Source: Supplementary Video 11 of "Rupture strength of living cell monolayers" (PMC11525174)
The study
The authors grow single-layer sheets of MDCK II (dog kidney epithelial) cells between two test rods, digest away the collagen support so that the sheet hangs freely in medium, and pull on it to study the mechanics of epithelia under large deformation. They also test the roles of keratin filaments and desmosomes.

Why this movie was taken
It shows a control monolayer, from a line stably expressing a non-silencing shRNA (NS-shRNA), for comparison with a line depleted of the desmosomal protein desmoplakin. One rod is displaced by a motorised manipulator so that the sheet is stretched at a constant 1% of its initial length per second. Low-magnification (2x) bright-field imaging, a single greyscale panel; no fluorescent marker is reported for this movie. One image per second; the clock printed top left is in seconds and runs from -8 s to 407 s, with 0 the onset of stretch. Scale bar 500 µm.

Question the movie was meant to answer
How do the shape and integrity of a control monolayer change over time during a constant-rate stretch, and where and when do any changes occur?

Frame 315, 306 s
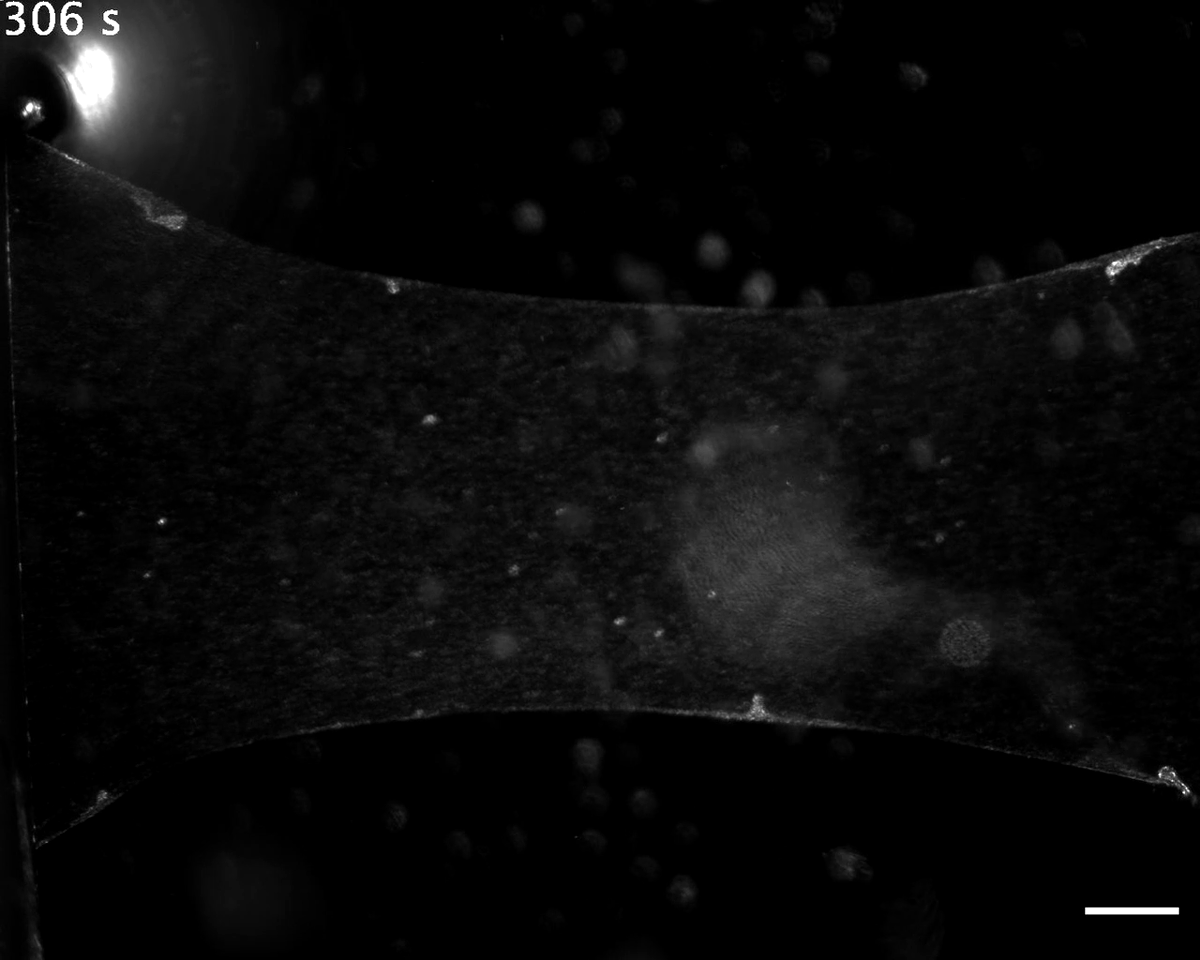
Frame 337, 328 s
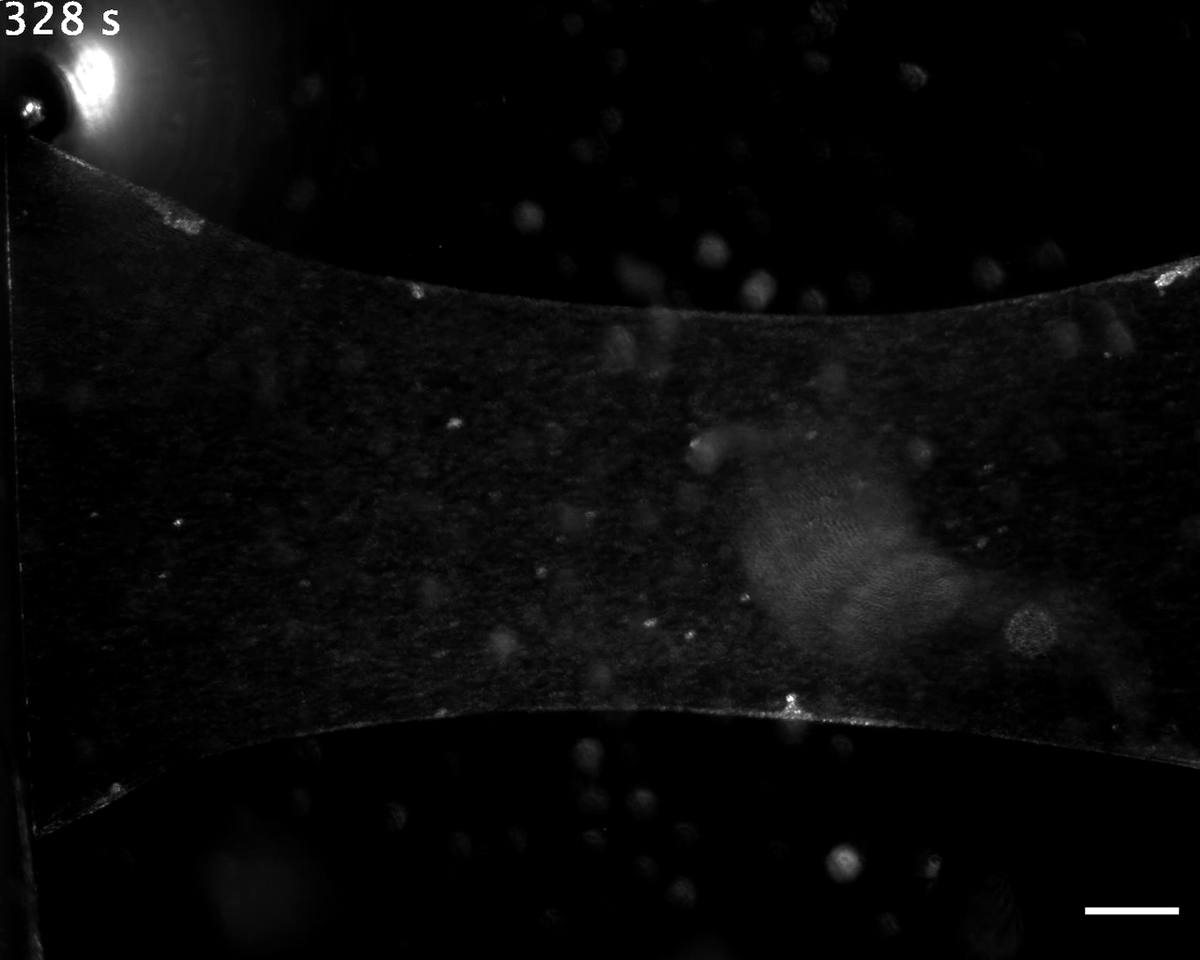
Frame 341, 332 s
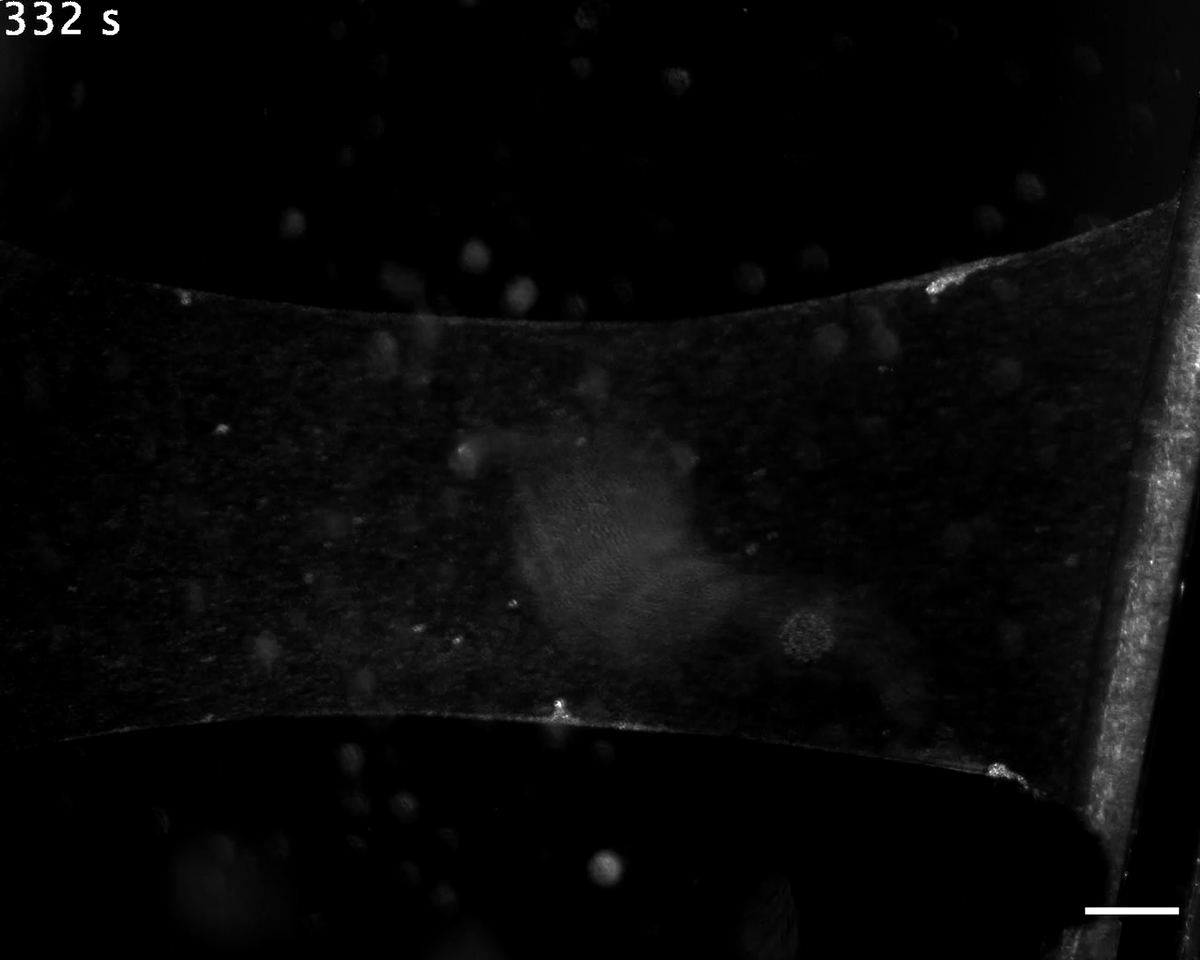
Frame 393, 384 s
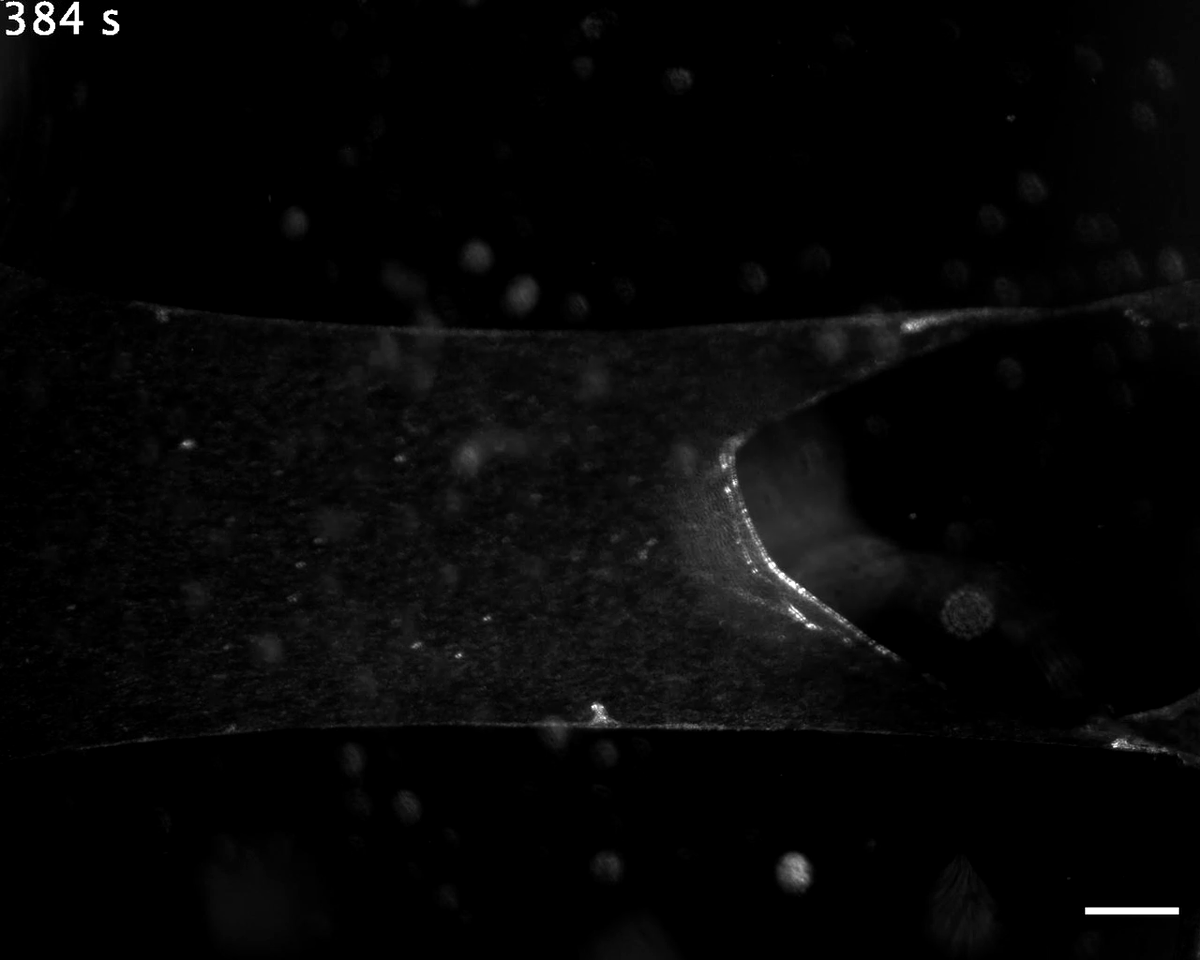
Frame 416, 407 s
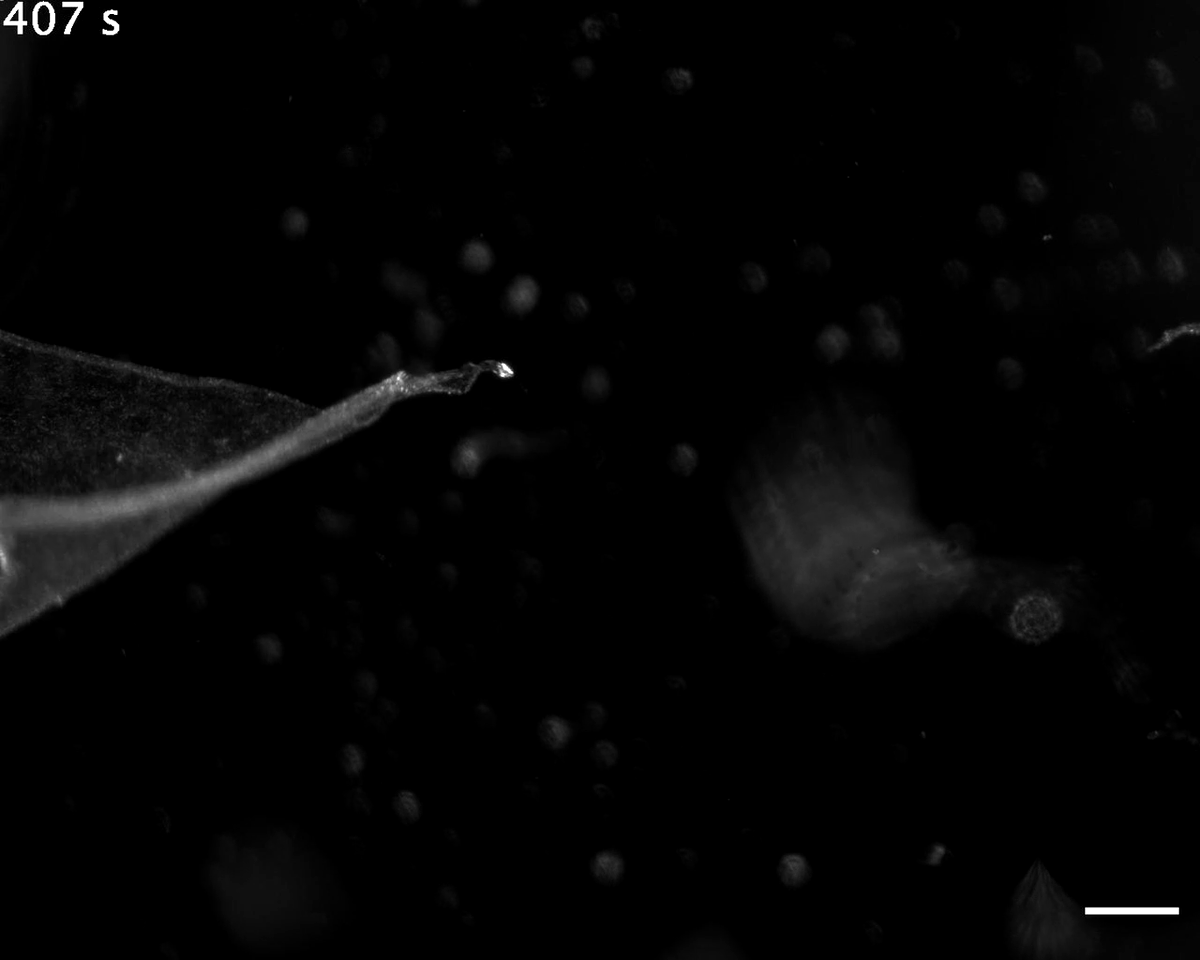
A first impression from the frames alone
A hole opens inside the tissue, stays near 100 µm for about 15 s, then runs. Seen in the frames viewed at full rate: from about 361 s a gap roughly 100 µm wide travels with the sheet and barely widens. It doubles in width between 377 and 378 s, reaches about 1 mm by 380 s and over 2 mm by 382 s. The imposed strain rate does not change. Established knowledge: cracks can be stable below a critical size or load. Inference: cells around the gap hold it for a while, perhaps because desmosome-linked keratin shares the load, until slow bond loss or rising tension passes a threshold. The running speed, under about 1 mm/s, is far below what inertia would set, so drag or junction rupture kinetics probably limit it. Two regimes in one hole suggest delayed fracture rather than a simple strength limit.

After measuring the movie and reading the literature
Small tissue hole creeps open, then suddenly runs
In one stretched sheet of kidney cells, a hole about a tenth of a millimetre wide widened slowly for about 15 seconds and then tore through most of the sheet in a few seconds.

First, what could not be tested: cause. No force trace, junction marker, held-rod trial or second NS-shRNA movie exists here, so the reader's delayed-fracture and keratin ideas remain untested. What follows rests on one measured hole in one control sheet.

The hole is real. A round black spot moves with the tissue through frames 372-386 and is where the final tear opens; background debris is still. Dark patches of similar area appear nearby in single frames, so persistence and outcome, not darkness, identify it. Its birth is uncertain: a fainter spot exists from 352 s but is no larger than ordinary patches, and my early alignment was poor because the speck I followed drifts relative to the tissue.

It did not stay at a fixed size. Width rose from 71 to 126 µm between 362 and 377 s, about 3.75 µm/s, and area about 2.3-fold, while nominal sheet length rose about 3%. Growth was uneven, nearly flat in the last five seconds. Width was then 275 µm at 378 s, 341 at 379 s, 1110 at 380 s and 1808 at 381 s. Slow growth followed by a run is seen; true arrest is not. Loading was nearly but not exactly constant: rod and sheet stepped slightly back at 375 s.

Of four other movies opened, one (DMSO) shows, by eye, an interior opening that enlarges and then runs. One (K14-R125C) shows an opening lengthening from 175 to about 274 µm over 30 s without itself running while other holes merged and ran. Two (WT, DSP-shRNA) show edge cracks only, in sparse frames. The mutant opening argues weakly against a keratin-specific hold and against one critical size; it is a single case, perhaps shielded by neighbours.

The source paper, the only paper opened, already reports bulk starts and fronts alternating pauses and rapid phases along junctions, counts bulk starts, and shows an NS sheet with an interior hole as rupture onset. Its supplement leaves in-plane propagation to future work. Fig. 4, with NS statistics, was not opened. Each side of this hole advanced roughly 280-430 µm/s at 379-381 s, above the velocities plotted for WT and K14 (to about 130 µm/s), but mine includes elastic opening and is not the same measure.

Best reading: a bulk opening grew slowly and then became unstable; junction detachment is inferred. What is new is a size-time curve for one hole, a new case of a reported behaviour.

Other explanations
1. Delayed fracture with a critical size or waiting time (about 0.3, a subset of the best explanation). For: abrupt change near 126 µm. Against: load was rising, so a plain strength limit fits as well; the K14 opening passed 270 µm without running (other line, possibly shielded by neighbouring cracks).
2. Run triggered by the rod hitch or by joining a neighbouring weak spot (about 0.2). For: step back at 375 s; second small dark spots nearby; bright flap on the hole's right side at 378 s. Against: step is below 0.5 px and 3 s before the run.
3. Early spot is thin tissue, not a through hole (about 0.15 after 363 s, about 0.5 before 361 s). For: other dark patches reach the same value and area in single frames. Against: persistent zero value, round edge, tear starts there.
4. Desmosome-linked keratin specifically holds the hole (about 0.15). For: none in this movie. Against: one slow K14-R125C opening; untested in DSP-shRNA, where no interior hole was seen.
5. Camera or splice artefact (below 0.03): debris still; the camera repositioning at frames 337-341 is 20 s earlier.

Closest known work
Nearest, and the only paper opened: PMC11525174 (source). Same: bulk starts, pauses and fast phases, junctional path, an interior hole in an NS sheet. Left as new: a measured size-time curve of one bulk hole before and during its run. Seen only as search abstracts, not opened: PMC8516960 (intermittent subcritical crack creep in non-living interfaces), PMC13370384 (MDCK contact rupture under large stretch), PMC13469578 (spontaneous holes in MDCK monolayers, model). Searches; other prior work may exist outside this index.

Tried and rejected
First speck tracker locked on the wrong feature, reseeded; the reseeded speck drifts relative to the tissue and was dropped as evidence of registration. High thresholds merged the hole with dark tissue and were replaced by 0.7-1.8. The pre-361 s spot was rejected as a proven hole. Identity of ED Fig. 6a(i) with this movie not established. Corner rod shift is diluted by static content, so only its sign is used. DMSO hole not measured (haze, frame edge). The K14 measurement uses a relative threshold; at 0.4 the area falls from 24000 (242 s) to 20196 µm2 (246 s), so its last frames are unreliable.

